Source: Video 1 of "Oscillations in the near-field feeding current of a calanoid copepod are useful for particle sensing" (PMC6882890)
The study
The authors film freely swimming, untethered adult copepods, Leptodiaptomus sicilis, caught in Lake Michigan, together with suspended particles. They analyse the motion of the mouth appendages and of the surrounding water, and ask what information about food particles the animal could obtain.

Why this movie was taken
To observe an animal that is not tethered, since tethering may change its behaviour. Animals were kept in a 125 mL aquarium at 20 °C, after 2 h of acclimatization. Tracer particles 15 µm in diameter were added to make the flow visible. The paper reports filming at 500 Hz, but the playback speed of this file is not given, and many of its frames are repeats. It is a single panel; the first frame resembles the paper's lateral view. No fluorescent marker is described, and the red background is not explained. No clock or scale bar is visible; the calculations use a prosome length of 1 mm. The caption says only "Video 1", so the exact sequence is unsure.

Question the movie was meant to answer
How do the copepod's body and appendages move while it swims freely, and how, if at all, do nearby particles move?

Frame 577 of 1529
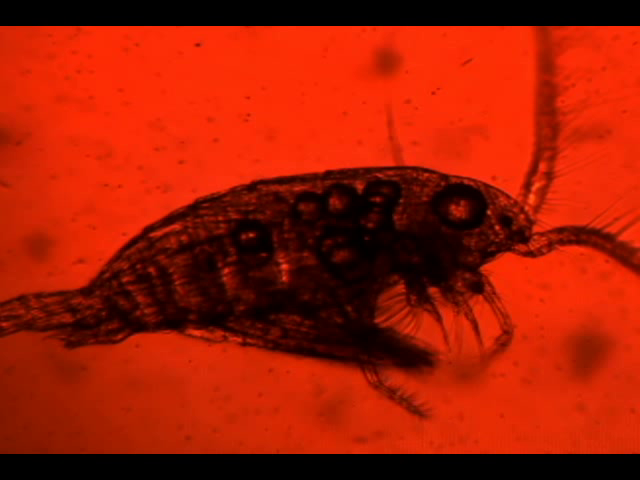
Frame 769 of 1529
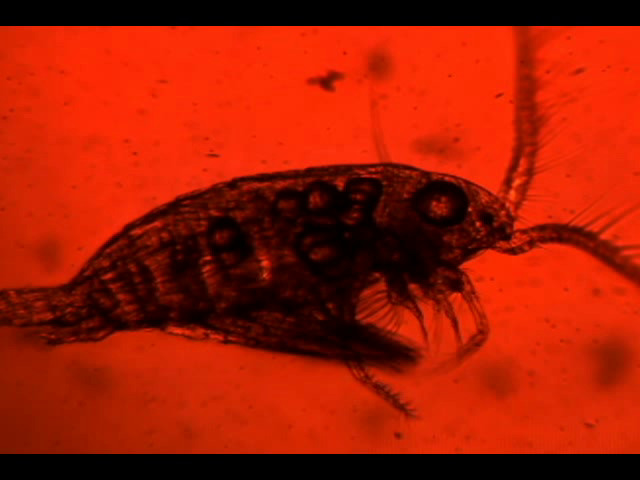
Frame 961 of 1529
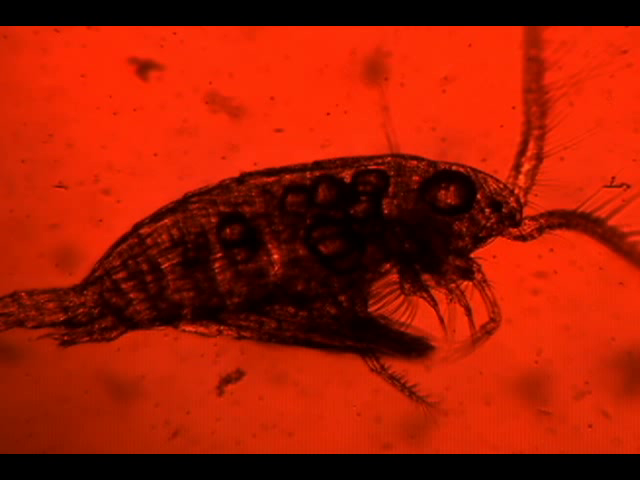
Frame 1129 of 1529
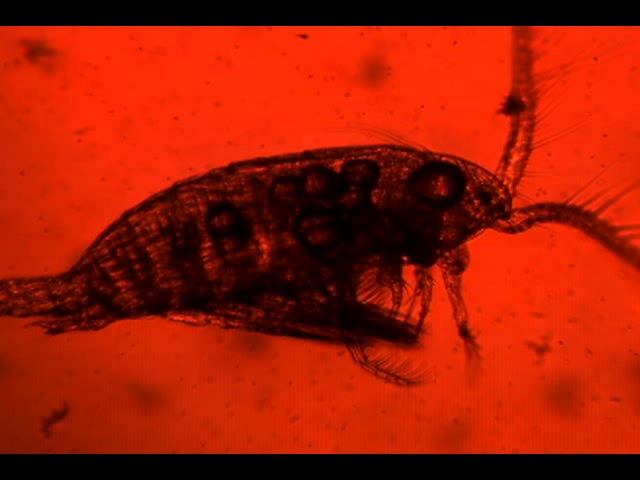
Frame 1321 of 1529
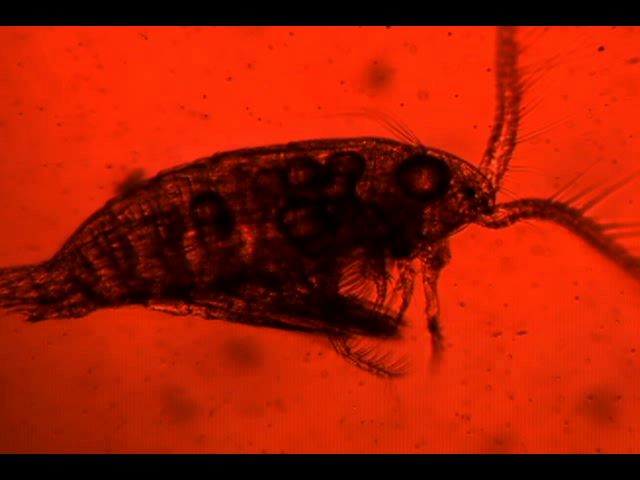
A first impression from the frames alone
Four-kick bout follows passage of a clump through the limb field, but starts after the clump has already gone by. Seen: a large clump meets the probable second antenna, is carried under the legs during ordinary beats, and only then do the leg bundle and maxillipeds kick four times (about 892-946). At 917 the leg bundle is tilted down and the maxilliped has left its usual place. Inference: the delay fits a sensory response or limb cleaning better than active rejection, because ordinary flow had already moved the clump. Later clumps at similar range (1092-1321) pass without kicks, so proximity alone is not enough.

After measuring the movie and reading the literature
Copepod leg-kick burst after meeting a large clump
In one film of one copepod, four forward-pushing leg kicks began about two limb beats after a large clump overlapped its second antenna, while the clump was still passing its leg bases, but only two of four such clump overlaps came with kicking, so the cause is untested.

The cause of these kicks cannot be tested here: there is one animal, one view, two bouts, no depth and no clock.

A copepod beats its mouth limbs almost without change for most of the film, swimming legs folded forward. Twice the legs join in. The first reader tied the first bout to a passing clump and argued that it began after the clump had gone.

The bout is real. Leg motion in a window that follows the body sits at 8.1±0.9 grey levels, climbs from 889, peaks at 61 and is near rest at 949; nothing outside the two bouts exceeds 11.6. The legs reach their lowest point four times and the probable maxilliped sweeps with them. A sharp clump overlaps the second antenna, in projection, at 862-865 and is hidden by 868.

The timing claim needs correcting. A nub shows behind the leg bases at 886 and becomes a whole clump that is clear only at 931. So the clump had passed the antenna but still overlapped the leg bases when kicking started, about two beats after the overlap.

The kicks move the animal forward about 21 pixels against its backward drift, and the limb beat shortens from about 15 to 12 frames. A second bout starts at 1447, as another clump is first seen across the forward first antenna; a jump follows when that clump reaches the second antenna. The beat change is weak in that bout (correlation 0.32, then 0.04 at twice the lag), and its forward movement is uneven.

Does a clump cause kicking? Both bouts start near a clump overlap, but only two of the four overlaps I examined came with an onset. A clump crossing the other first antenna (1108-1140) and a blurred one in the limb field (1186-1213) brought none. The delays also differ: 24-30 frames in one case, near zero in the other as far as the frame edge allows. I put a sensory trigger at about 40% and spontaneous repositioning at about 35%. Ejection and cleaning are less likely but not excluded; ejection is not needed, since the clump was already emerging before the first large swing.

I found no leg kicks described in the parts of the paper read; its Fig. 2a shows an animal that stops and recedes from a particle. Hops and escapes by leg strokes are known in Acartia (PMC3356345). What is left as new is small: kicks in step with continuing feeding beats, seen well in one bout. I rate it a new case of a known kind.

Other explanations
1. Spontaneous repositioning swim, about 35%. For: both bouts interrupt long backward drift and move the animal forward; leg kicks are the ordinary way copepods hop; it explains the 2 overlaps without kicks and the unequal delays. Against: both onsets lie near a clump overlap.

2. Active ejection of a clump at the leg bases, about 12%. For: it still overlapped the leg bases at onset and came fully clear only during the kicks. Against: its nub was emerging at 886-892, before the first large swing, and by eye it then moves back at about the rate of a nearby bead, so plain flow is enough.

3. Limb cleaning, about 12%. For: the maxilliped sweeps widely among the legs. Against: a like bout starts before its clump reaches the mouth limbs, and the kicks move the body; no limb is seen rubbing another. Movement does not exclude cleaning as well.

4. Artefact (splice, camera shift), about 1%. Background change does not jump in bout 1 and the body track is continuous.

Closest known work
Nearest opened: PMC3356345 (Acartia tonsa, holographic video; passages read). Same: it separates appendage beating, hopping by a quick leg movement that shifts or reorients the animal, and escape by repeated leg motion. Differs: another species; both hops and escapes there include first-antenna movement, whereas in bout 1 here the forward first antenna stays spread and limb beating continues. Left as new: four leg kicks in step with continuing feeding beats, in one bout of one animal, following a clump overlap. The passages read give no clump-to-kick delay; its supplement on food rejection was not read.
PMC6882890 (source; opened): stop-and-recede reaction, no kick bout found.
PMC3480368 (passages read): nauplii; background on adult swimming legs.
PMC10336373 (abstract seen; keyword read returned no match, so not excluded).
PMC10571817 (Paracalanus feeding video; not opened).
Older rejection studies are recalled from memory only and were not tested.

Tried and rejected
- Automatic clump track after 931 locked on to the black bottom border (constant area 1196); discarded, positions read by eye.
- Edge-sharpness index for depth: several boxes included the border, antennule or body; no depth is claimed from it. 'Blurred' for the 1108-1213 clump is from its look and low contrast.
- Single-frequency fit in bout 1 gave 6 frames, a harmonic on the 3-frame grid; replaced by autocorrelation, which is weak in bout 2.
- The first reader's control, 'later clumps at similar range pass without kicks': the one in the limb field looks out of focus, probably at another depth, so it is weak but still counted among the 2 overlaps without kicks.
- My first reading put the sensory cause at 50% and treated body movement as strong evidence against cleaning; both were lowered.
- Video 3: no hop seen, but no clump and legs hidden.

